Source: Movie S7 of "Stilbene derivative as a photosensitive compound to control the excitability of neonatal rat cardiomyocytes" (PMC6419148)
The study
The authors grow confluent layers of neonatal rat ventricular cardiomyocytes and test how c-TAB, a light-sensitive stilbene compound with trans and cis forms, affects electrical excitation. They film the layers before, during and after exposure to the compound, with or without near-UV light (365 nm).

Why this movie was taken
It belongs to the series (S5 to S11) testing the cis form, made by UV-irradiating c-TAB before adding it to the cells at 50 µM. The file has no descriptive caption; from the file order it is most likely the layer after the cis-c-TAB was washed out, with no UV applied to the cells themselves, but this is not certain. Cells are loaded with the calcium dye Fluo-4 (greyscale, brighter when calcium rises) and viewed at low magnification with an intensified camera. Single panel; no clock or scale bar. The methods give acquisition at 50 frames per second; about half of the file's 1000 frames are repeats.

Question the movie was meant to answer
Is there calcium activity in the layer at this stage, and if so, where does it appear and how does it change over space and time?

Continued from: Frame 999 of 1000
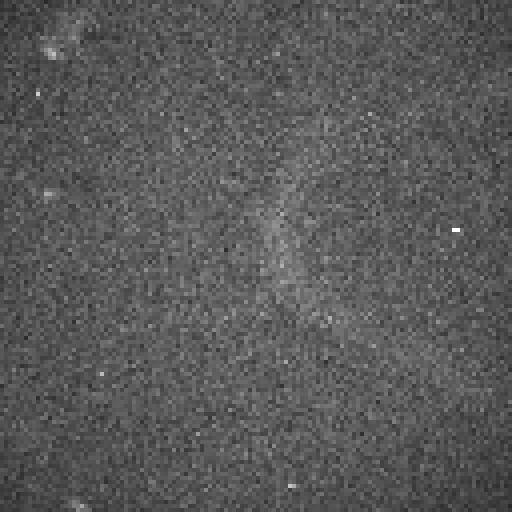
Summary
The cardiomyocyte sheet works as a coupled excitable tissue. A depolarised cell passes gap-junction current to its neighbours; in cells brought to threshold, calcium entry triggers sarcoplasmic reticulum release, which Fluo-4 reports before pumps and exchangers clear it. At the stated acquisition rate, with evenly spread repeats, 100 frames last about one second.

A wave enters around frame 67 (0.7 s). Its tongue hesitates near frames 97–103, breaks through by frame 113 and fans out by frame 133, while a sideways lobe turns back toward the entry edge. The core relaxes from about frame 147; sparse marginal fronts survive past frame 179 (1.8 s) and end near frame 237 (2.4 s). The sheet rests through frame 557.

A second wave enters around frame 649 (6.5 s), repeats the hesitation, reaches deep tissue by frame 701 and recedes to the margins by frame 763. It ends near frame 800 (8.0 s), and rest continues to frame 999. Neither turning lobe re-excites the original path. Throughout, scattered single cells fire on their own without starting a wave.

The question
Yes. The layer produces two propagated calcium waves 5.8 seconds apart, both entering from the same edge beyond the field. Frames 1, 557 and 999 show the sheet at rest; frames 91–179 and 673–763 show the waves, with frames 133 and 711 showing closely matched active regions. Each wave needs about 0.6 s to run from the entry edge to the far side, spreads more slowly sideways, and thins out at the margins. A second, local kind of activity is the firing of at least a dozen isolated cells, many with intervals between about 1.4 and 3.8 s.

The movie answers clearly that activity exists, where it appears, in what order and how often. It gives no absolute speed, because no scale is given. The neighbouring recordings fit a washout reading: S5 shows waves about 3.4 s apart, and S6 shows no wave in 10 s although single cells still fire. Their labels are inferred from file order and their fields do not match this one, so the slower rate here cannot be assigned to c-TAB.

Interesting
1. Both beats pause for about 0.06–0.08 s at the same narrow tongue until neighbouring cells fire, and local activation times repeat to within a few hundredths of a second across most of the field. This suggests a source-sink mismatch at a stable structural or coupling defect. The repeated pause is well supported; its cause is moderately likely. Map voltage and connexin-43 in the same field, and pace from another side.

2. Isolated points recur with the shape of calcium transients, some with steady rhythms (one about every 1.8 s). Some sites also join the waves; others ignore them. They are probably spontaneously active cells too weakly coupled to drive their neighbours, though a single cell cannot be resolved. Separately, the bright specks within the two waves match closely (frames 133 and 711) but do not match those in other recordings from this series, so they belong to this tissue rather than to the detector. Confidence is high that both are biological, moderate on the coupling explanation. Test it with dye transfer between those cells and their neighbours.

3. The faint central arc drifts by about 7% of the field's width over the movie, and the broad part of one corner patch fades after about frame 860. Neither follows the beats. Drifting illumination or moving out-of-focus material is likelier than slow calcium elevation. Confidence is moderate; refocus during rest and compare with a calcium-insensitive dye.

